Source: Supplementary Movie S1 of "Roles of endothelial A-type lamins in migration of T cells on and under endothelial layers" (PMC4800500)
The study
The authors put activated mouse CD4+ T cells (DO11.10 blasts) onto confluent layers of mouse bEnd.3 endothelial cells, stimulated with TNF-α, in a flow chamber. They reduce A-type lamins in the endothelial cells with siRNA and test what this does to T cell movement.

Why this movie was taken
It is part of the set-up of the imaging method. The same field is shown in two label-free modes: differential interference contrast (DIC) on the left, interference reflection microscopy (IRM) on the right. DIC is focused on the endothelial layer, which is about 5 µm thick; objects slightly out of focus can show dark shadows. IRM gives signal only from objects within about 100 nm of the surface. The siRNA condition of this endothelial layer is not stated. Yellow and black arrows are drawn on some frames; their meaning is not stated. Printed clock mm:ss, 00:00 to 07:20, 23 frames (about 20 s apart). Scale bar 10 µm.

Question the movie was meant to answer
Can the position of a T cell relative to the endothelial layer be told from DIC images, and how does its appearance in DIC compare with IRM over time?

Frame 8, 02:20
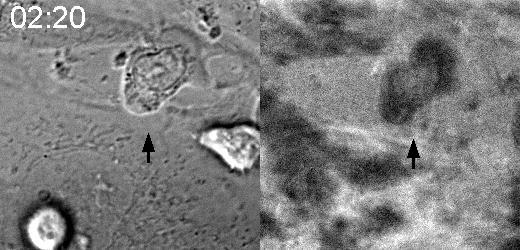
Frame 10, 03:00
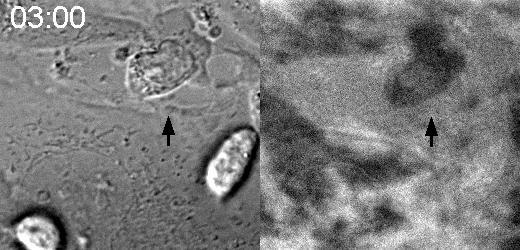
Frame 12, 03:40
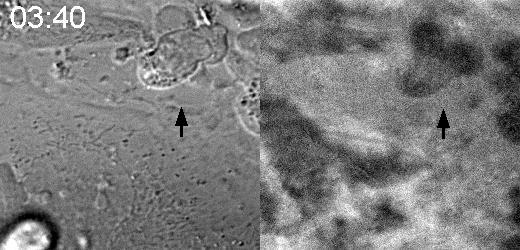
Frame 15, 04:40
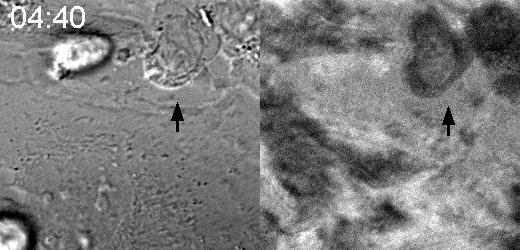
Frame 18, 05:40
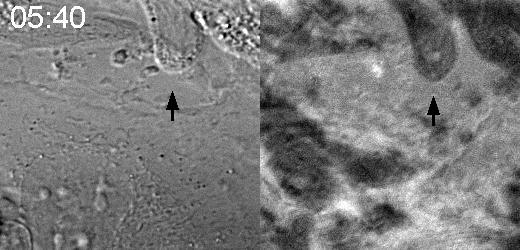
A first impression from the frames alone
The under-layer T cell drops a front lobe as an on-top T cell arrives, and re-extends that way once it has passed. Seen: at 03:40 the arrowed cell has two front lobes beneath the endothelium. At 04:00 a bright, shadowed on-top T cell enters beside the first lobe's position, and that lobe is gone. At 04:20 the on-top cell flanks the arrowed cell. At 04:40 it has moved off and the arrowed body has re-extended toward the first lobe's side. The notes credit the under-layer neighbour or a spontaneous switch and do not consider the cell above. Inference: an on-top T cell could press the endothelium down, or make it contract, and so close the space below. Two T cells could then influence each other mechanically through the endothelium. This is a single coincidence, and the neighbour's contact overlaps it in time.

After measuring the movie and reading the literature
Buried T cell's front lobe vanishes, then returns
In one event, a T cell crawling beneath a blood-vessel cell layer lost one of its two front lobes in the same 20-second step in which another T cell passed overhead and filled that place again 40 seconds later, but it had already begun shifting toward its other lobe, so the cause cannot be told.

The causal test cannot be run. It needs many passes of on-top over under-layer T cells at higher speed; this movie has one, sampled every 20 s, and the five other movies have none usable. Everything below concerns one event in one cell.

What is seen. The arrowed T cell crawls beneath the endothelium with two fronts. The first makes a dark close-contact patch in IRM of nearly constant area from 02:40 to 03:40 (934-1067 px). At 04:00 it is lost (192 px), at 04:20 still lost (196 px), and at 04:40 the same place is filled again (1322 px). This is not drift. It is not shading: on-top cells elsewhere change IRM by only -8 to +41 grey levels, and the lobe is still missing at 04:20 with nothing above it. At 04:00 a bright, shadowed on-top cell covers the upper part of the lobe's former place; by 04:20 it is about 10 µm away. DIC at 04:20 shows a small pale arc at the lobe site without IRM darkness: a lifted lobe, early regrowth or an empty pocket. Only the close contact is certainly gone.

What is inferred. I favour an ordinary front switch. By 03:40, before overlap, the second lobe had grown, the nucleus-like mass lay toward it, and 344 px of contact near the first lobe's base had gone. An under-layer neighbour met the second lobe at 04:00-04:20, and the cell swung back as they separated. Of the cell's two front losses, the second, at 04:40-05:00, happened with the on-top cell over 16 µm away. Against this reading, the first lobe kept its area until the very step of overlap, and that loss is the largest mapped front loss of this cell. Against the overhead reading, the loss reaches below the overlap, recovery lags, and simple pressing should keep a thin lobe close to the glass whereas IRM brightened. The neighbour's contact falls in the same step, so the order cannot be resolved.

The paper uses the movie only to validate DIC; Fig. 4B stops at 02:20, and Figs 6-8 plot transmigration, tracks and nuclear contacts. The nearest work, from the same group, saw pseudopods withdrawn from the subendothelial space at focal adhesions in 11 of 40 T cells. Front competition is known in dendritic cells and described in neutrophils under endothelium. Only the coincidence with an overhead cell is left as new. I found no such report, but one coincidence leaves it a lead, at about 13-20%.

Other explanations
1. The on-top cell disturbs the space below through the endothelium, about 20%. For: same 20 s step, real overlap at f13, loss of contact, pale DIC arc at f14 after it leaves, refill at f15. Against: 1 event; loss extends below the overlap; IRM recovery lags; the shift came first. Simple pressing should keep or darken contact, but IRM brightened, so the lobe emptied, lifted or withdrew (inference).
2. Contact with the under-layer neighbour alone caused the loss, about 10%. For: contact begins in the same step. Against: the second lobe, which touched the neighbour, stayed while the other was lost.
3. Masking or focus artefact, about 5%. Against: loss persists uncovered at f14; on-top controls do not erase or darken IRM. It could hide a thin lobe in DIC at f13.

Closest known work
Nearest: PMC5810271 (same group, passages opened). IRM of T cells at and under endothelium; 11 of 40 transmigrating T cells pulled pseudopods back from the subendothelial space on meeting focal adhesions. Same: an under-layer protrusion lost, seen by IRM. Differs: cells still transmigrating, trigger is focal adhesions, no cell above. PMC8167051 (passages opened): basolateral neutrophils try several routes and change direction often. Differs: neutrophils, no overhead cell. PMC7265309 (passages opened): dendritic cells retract the loser protrusion when the microtubule-organising centre enters the winner. Differs: channels, other cell type. PMC12307229 (abstract opening only): nucleus as probe. What is left as new: only the time coincidence with an overhead cell, n = 1. Searches for cross-layer interaction or T cell contact inhibition returned no match.

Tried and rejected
Tests the causal claim needs: many on-top/under-layer encounters compared with time-shuffled ones, faster sampling to order the events, and direct pushing from above. None can be run: S1 has 1 such encounter at 20 s. Optical masking rejected (f14 and on-top IRM controls). Drift or splice rejected (IRM stable; frame differences even). S6 as a repeat rejected (bloom, unknown layer). S4 as a control unusable.

